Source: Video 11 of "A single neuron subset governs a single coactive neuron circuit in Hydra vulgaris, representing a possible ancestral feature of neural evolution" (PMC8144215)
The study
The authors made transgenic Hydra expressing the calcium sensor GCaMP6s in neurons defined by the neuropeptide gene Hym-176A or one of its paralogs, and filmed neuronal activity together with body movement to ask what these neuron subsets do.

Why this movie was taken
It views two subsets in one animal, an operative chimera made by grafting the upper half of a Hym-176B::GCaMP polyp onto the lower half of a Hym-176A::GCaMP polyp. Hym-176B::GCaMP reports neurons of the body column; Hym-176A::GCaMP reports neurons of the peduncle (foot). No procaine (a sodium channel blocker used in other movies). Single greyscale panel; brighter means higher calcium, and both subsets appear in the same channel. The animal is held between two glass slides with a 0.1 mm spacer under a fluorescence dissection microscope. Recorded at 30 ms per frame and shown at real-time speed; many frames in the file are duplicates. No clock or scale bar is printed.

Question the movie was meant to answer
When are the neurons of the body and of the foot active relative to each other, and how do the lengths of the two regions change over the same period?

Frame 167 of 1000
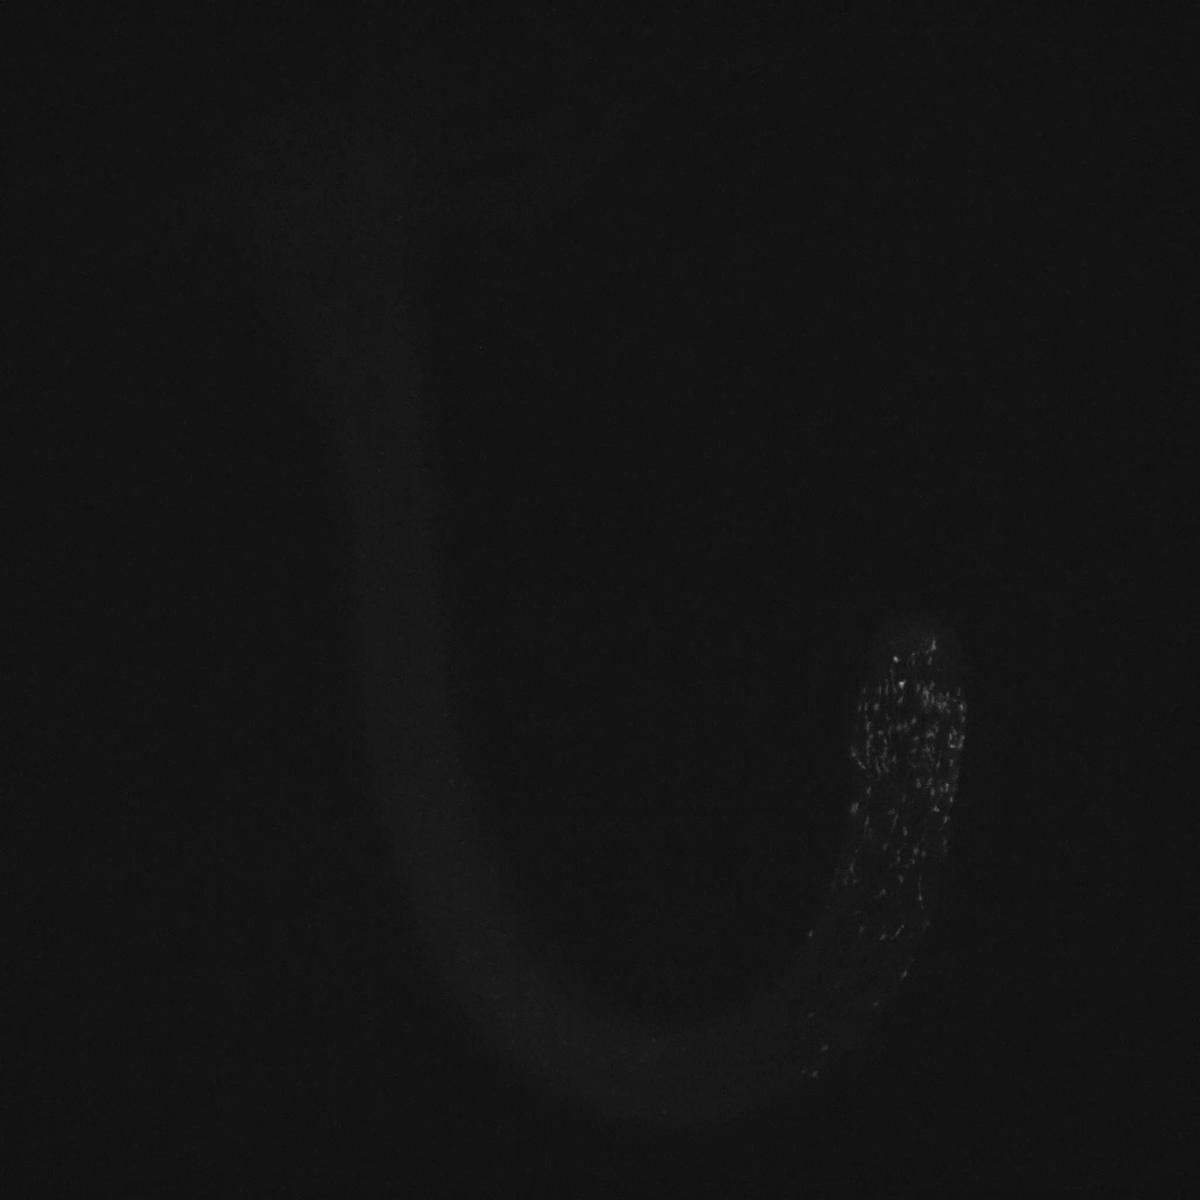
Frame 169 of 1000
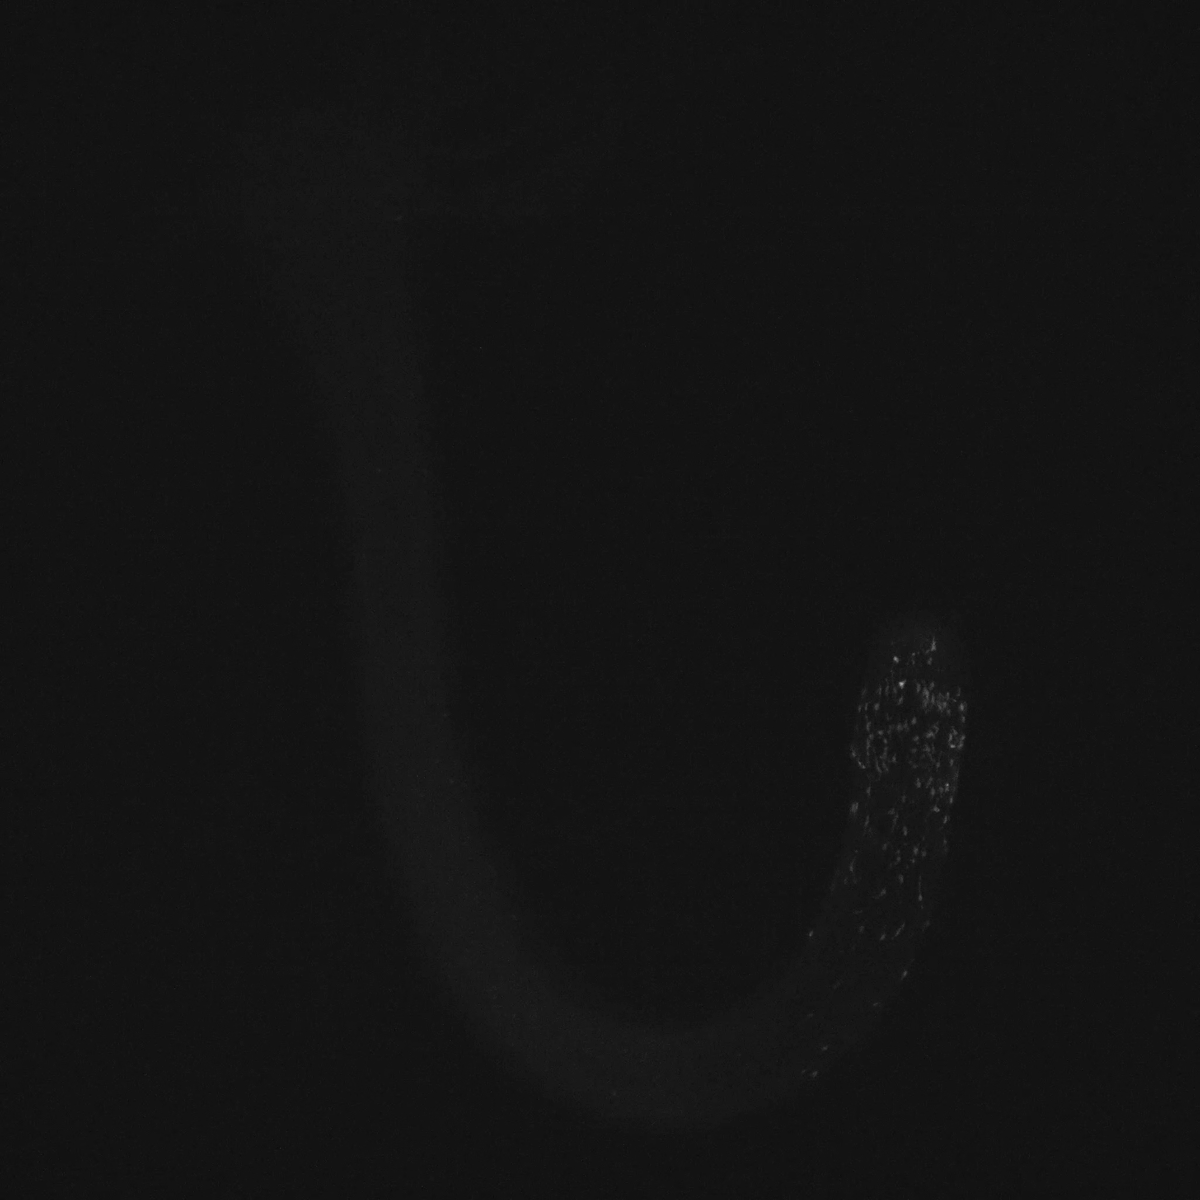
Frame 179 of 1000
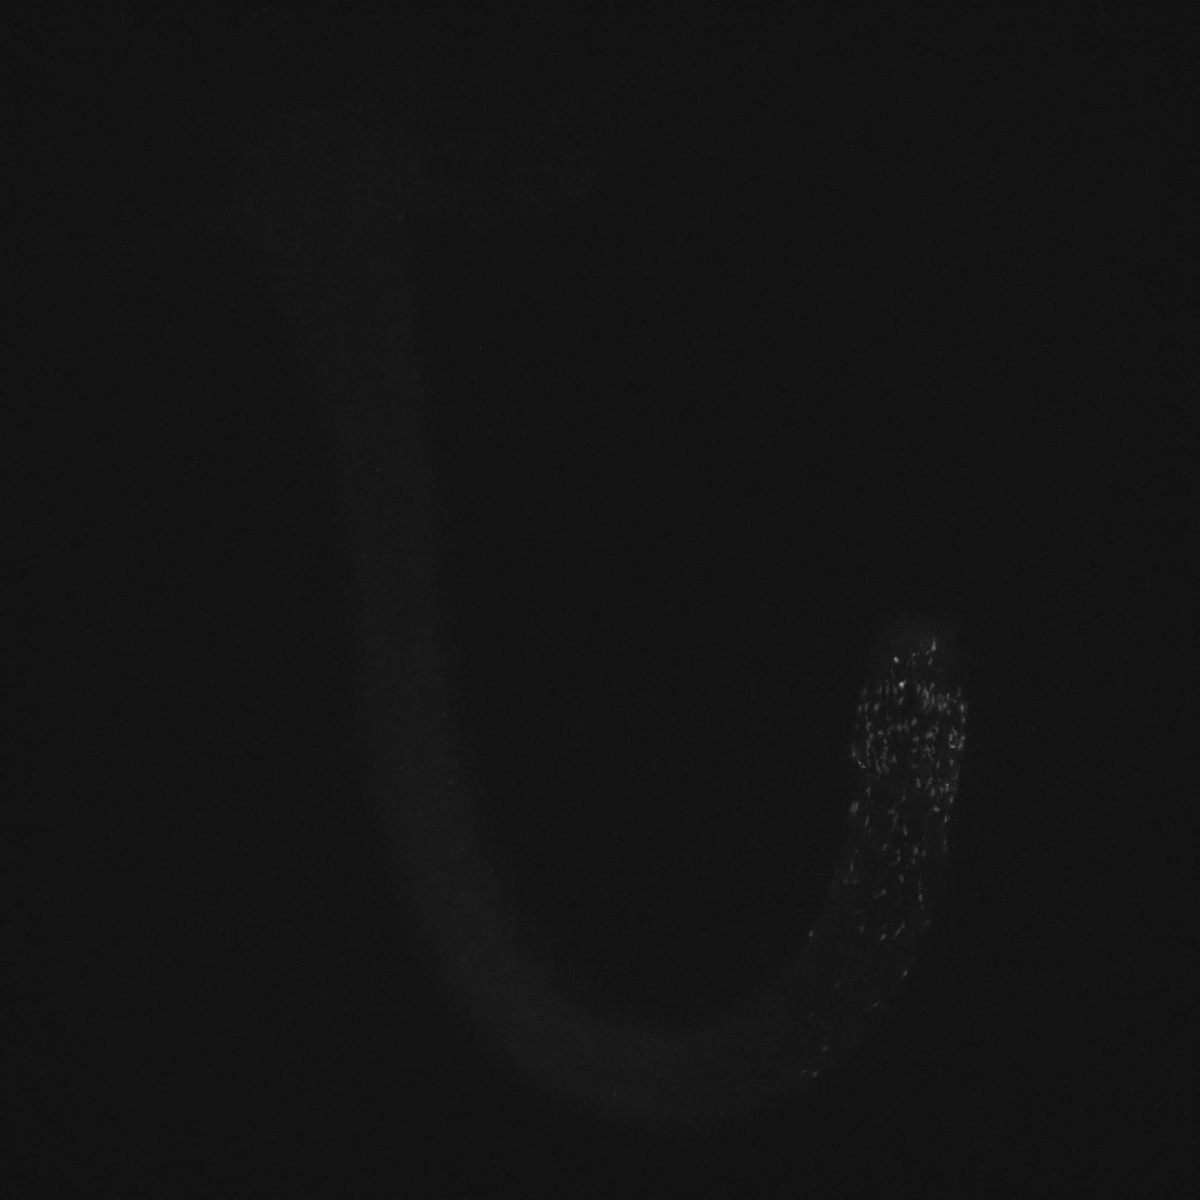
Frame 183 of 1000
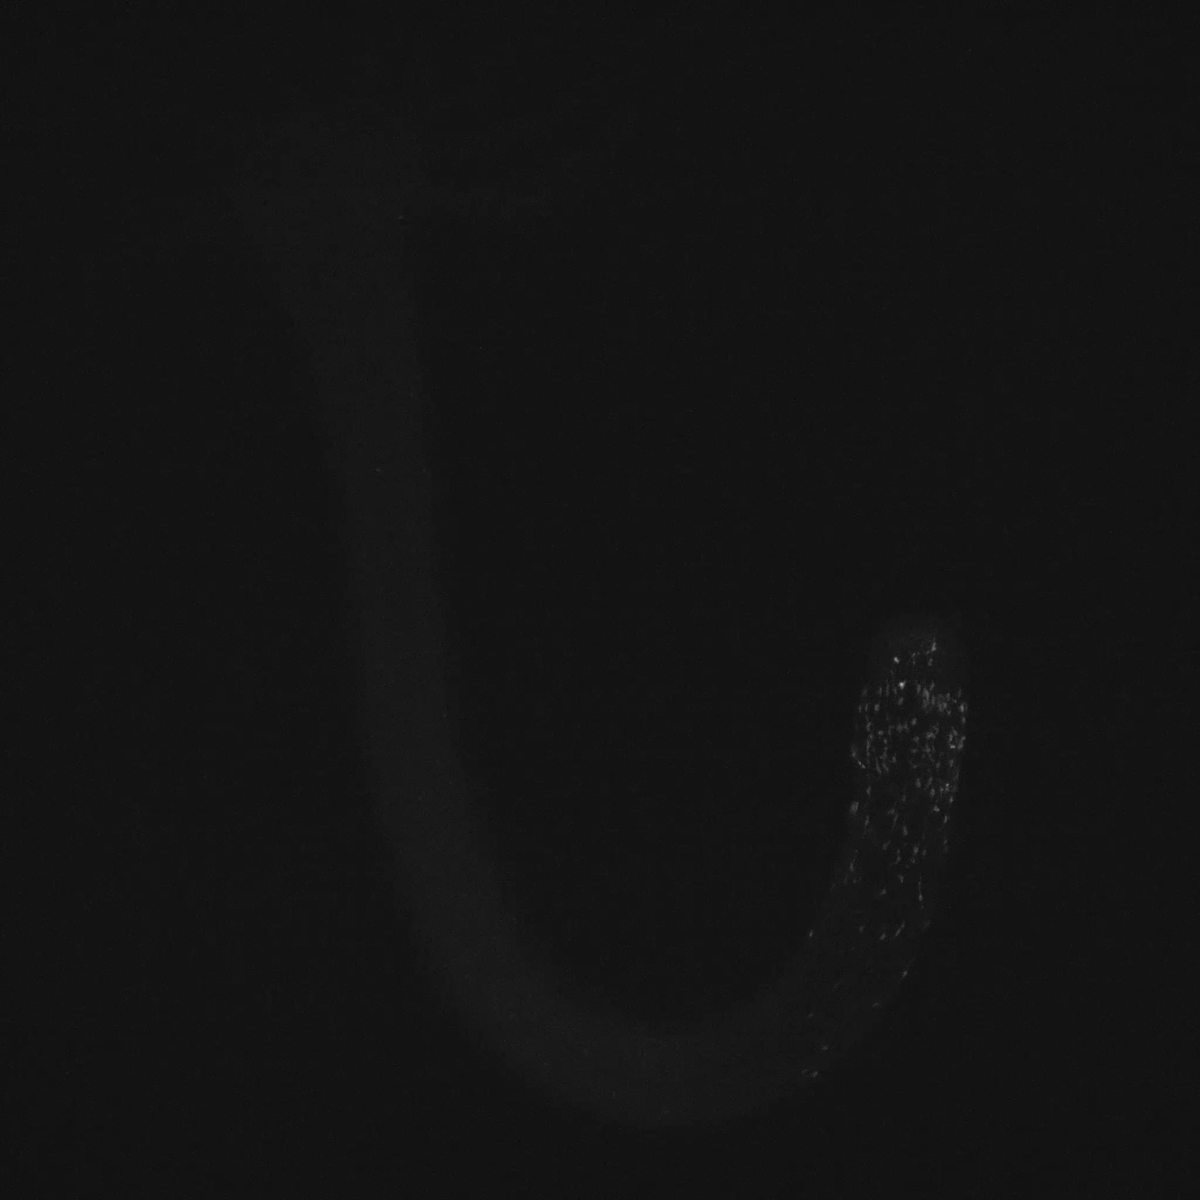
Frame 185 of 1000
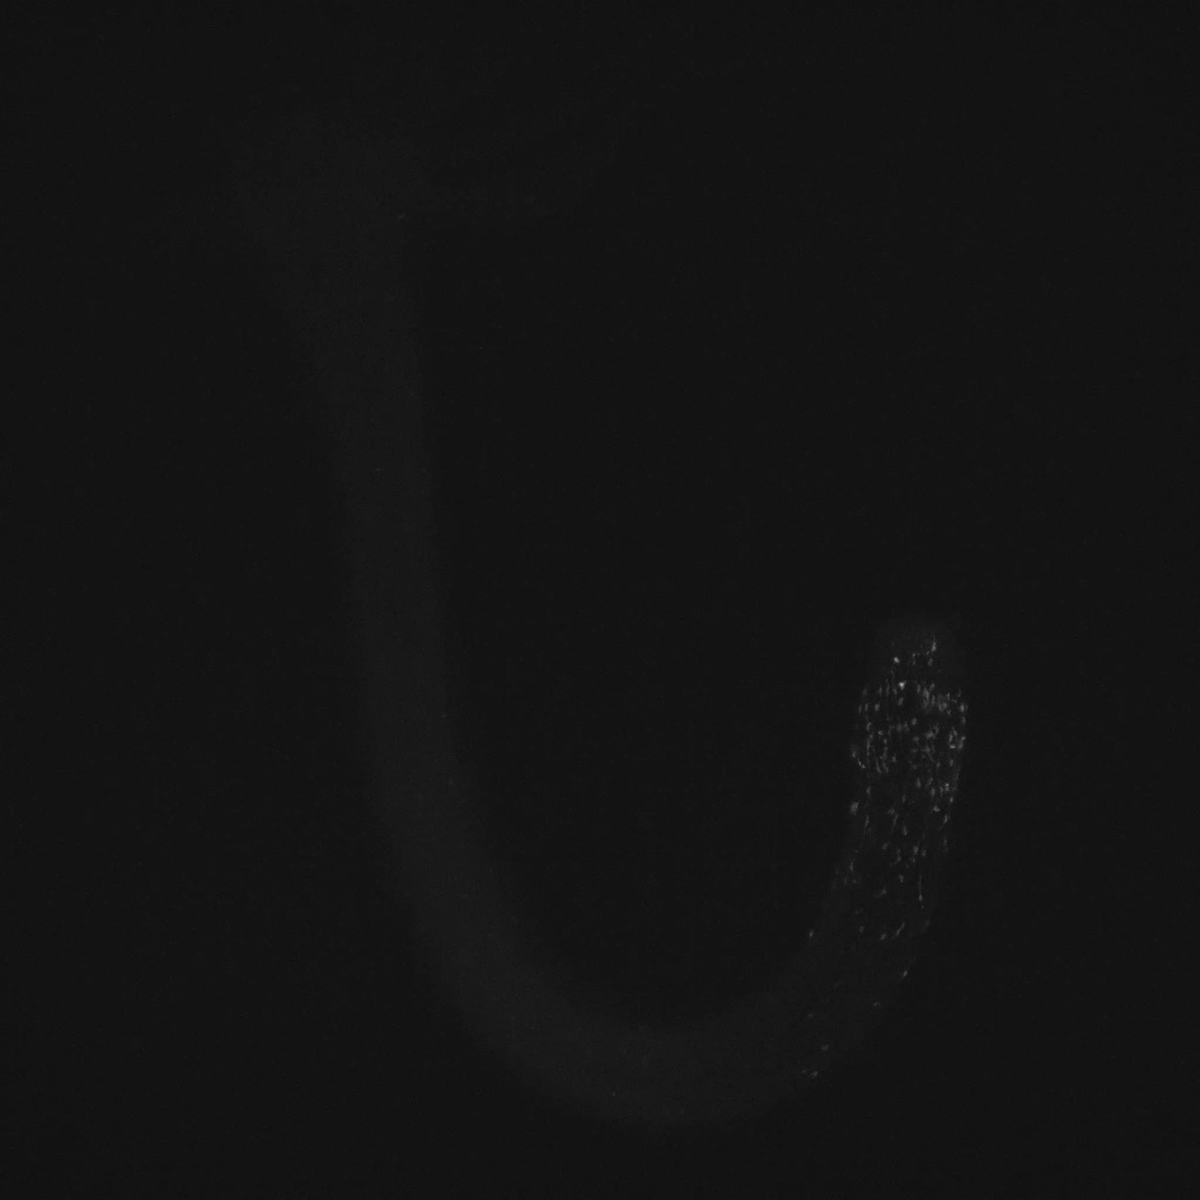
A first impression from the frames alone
Each pulse begins near the head and reaches the foot last, across the graft. According to the notes, body neurons just below the head brighten before any visible movement in the first pulse, and peduncle neurons follow about 0.1 s later by file time. Later pulses repeat the order with a smaller lead. By the sampled frame 229 the peduncle is strongly bright and only a few dim sub-head cells show, so the earlier subset is also the dimmer one. Brightness or detection bias should therefore hide a body lead, not create it. Classical electrophysiology often placed contraction-pulse initiation below the hypostome, while other work proposes a peduncle pacemaker. Inference: excitation travels toward the foot through a healed graft, or a common unlabelled driver reaches the body first. The lead is only one or two sampled frame steps.

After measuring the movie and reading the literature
Hydra pulses reach the foot last
In one grafted Hydra, the foot's nerve cells lit up a few hundredths of a second after the body's in later contraction pulses and after cells just below the head in the first, when cells along the body lit up with the foot although the authors describe that pulse as almost foot-only.

A Hydra contraction burst is a train of pulses in which the nerve nets of body and foot fire almost together. Where a pulse begins matters because some work places the pacemaker in or near the foot (PMC3882753).

The tests that would show transmission could not be run: no reciprocal graft, cut column or pan-neuronal movie exists here. One test came out against the broad claim. In the first pulse, upper and mid body are not securely ahead of the foot (3 of 14 spots at frame 219; at 217 the comparison reverses), and lower body has no lead. Only the sub-head group leads: 5 of 8 spots at 219 against 15 of 84 in the foot, a difference in rise of 0.30 (interval 0.18-0.40). The foot jumps at 221, before movement starts. The lead is one to two sampled steps, about 60-120 ms.

Later pulses are firmer. Foot bins trail most of the body in 7 of 7 pulses; by single cells the foot lags 23-59 ms, significantly in 5 of 6. The gradient inside the body is significant in only 3 of 6, and in pulses 5 and 6 the sub-head bin is not earliest. So 'the foot is last' is better supported than 'each pulse begins near the head'. Brightness does not explain it, since dim and bright foot cells start together.

The graft is not the cause. Under procaine the ungrafted double line keeps the order in 7 of 7 pulses and the chimera in 5 of 6; the sixth is foot-first, so the foot can fire alone ahead of the body. Without procaine the ungrafted line agrees only weakly. A common driver reaching the body first remains possible.

Most of this is in the source. Fig. 4D plots body before foot in this animal for Spike_1-6, five at *, although the text says no such shift was seen without procaine. Fig. 5C shows the head-to-foot wave under procaine.

What is left concerns one pulse. Spike_0 is missing from Fig. 4D, and the text calls the body mostly silent apart from two cells. At frame 221 I count 22 sub-head and upper/mid-body spots against 3 in a sham frame of equal compression phase. Most body traces in Figs 3D and S3B start only at or after this pulse, so those plots could miss it. The first pulse therefore looks weak in the body rather than foot-only. This does not contradict the stronger foot contraction the authors measured. The finding is mostly ordinary; the remainder is a small correction from one animal.

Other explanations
1. Unlabelled common driver reaching the upper body first, without a relay. For: a foot-first pulse (1 of 6); upper/mid body and foot nearly together in the first pulse. Against: nothing measured. About 30%, not separable here.
2. First-pulse leaders are the light-activated neck cells, which the authors think are another subset (Fig. 5D-E). For: only the sub-head group leads securely. Against: these cells do not explain the 14 upper/mid-body spots at 221. About 35% for the lead itself; not testable without identity labels.
3. Brightness or detection bias. Against: leaders are the dimmer cells; dim and bright foot cells start within 6 ms in 5 of 6 pulses. Under 5%.
4. Movement or focus. Against: 0.5 px or less through frame 221. Under 5% for the first pulse; pulses 1-6 move more and rest on local maxima.
5. Compression. For: sham at the same phase gives 3 sub-head, 2 lower-body and 36 foot spots. Against: real counts 8, 14, 11 and 84. About 5%; sub-head margin is smallest.
6. Different sensor expression in the two lines (mGCaMP, hGCaMP). Could shift onsets by tens of ms; untested. About 15% for the 23-59 ms lags; unlikely for the 0.3-0.4 s procaine lags.

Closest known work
PMC8144215 (source, opened) is the nearest. Same: body before foot in later pulses (Fig. 4D), under procaine (Fig. 4F,H), head-to-foot within the body (Fig. 5C), and a few body cells active in the first pulse. Left as new: about 22 sub-head and upper/mid-body spots (3 in sham) respond in the first pulse, sub-head before foot, without procaine.
PMC3882753 (opened at passages): pacemaker proposed in lower body/peduncle, opposite start.
PMC8324302 (opened at passages): cites Szymanski and Yuste 2019 for activity going foot to hypostome, opposite; its model sends information from hypostome to peduncle, which fits.
PMC11452936 (opened at passages): ec5 neurons belong to the contraction-burst circuit; no axial order in passages returned.
PMC7452734 (opened at passages): whole-body contraction-burst imaging; no axial order in passages returned.
Passano and McCullough: known only through citations.

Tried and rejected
Went against the reading: per-spot first-pulse onset, body vs foot p=0.12 and body gradient p=0.21; upper/mid-body lead at 219 not significant and reversed at 217, lower body none; 3 sub-head and 2 lower-body sham spots; pulse 1 p=0.19, pulse 2 body gradient -0.08; foot-first pulse in Video 13; lags of 2 frames or less in Video 10.
Dropped: my earlier statement that mid and lower body precede the foot in the first pulse. Dropped as unreliable: spot differences after frame 223 (movement); foot-tip bins of pulses 1 and 4-6 in raw sums (drift). Failed: loading four movies in one call, repeated in two; 2 of 4 pulses in Video 14 could not be timed. Fixed regions make lags in other movies approximate.

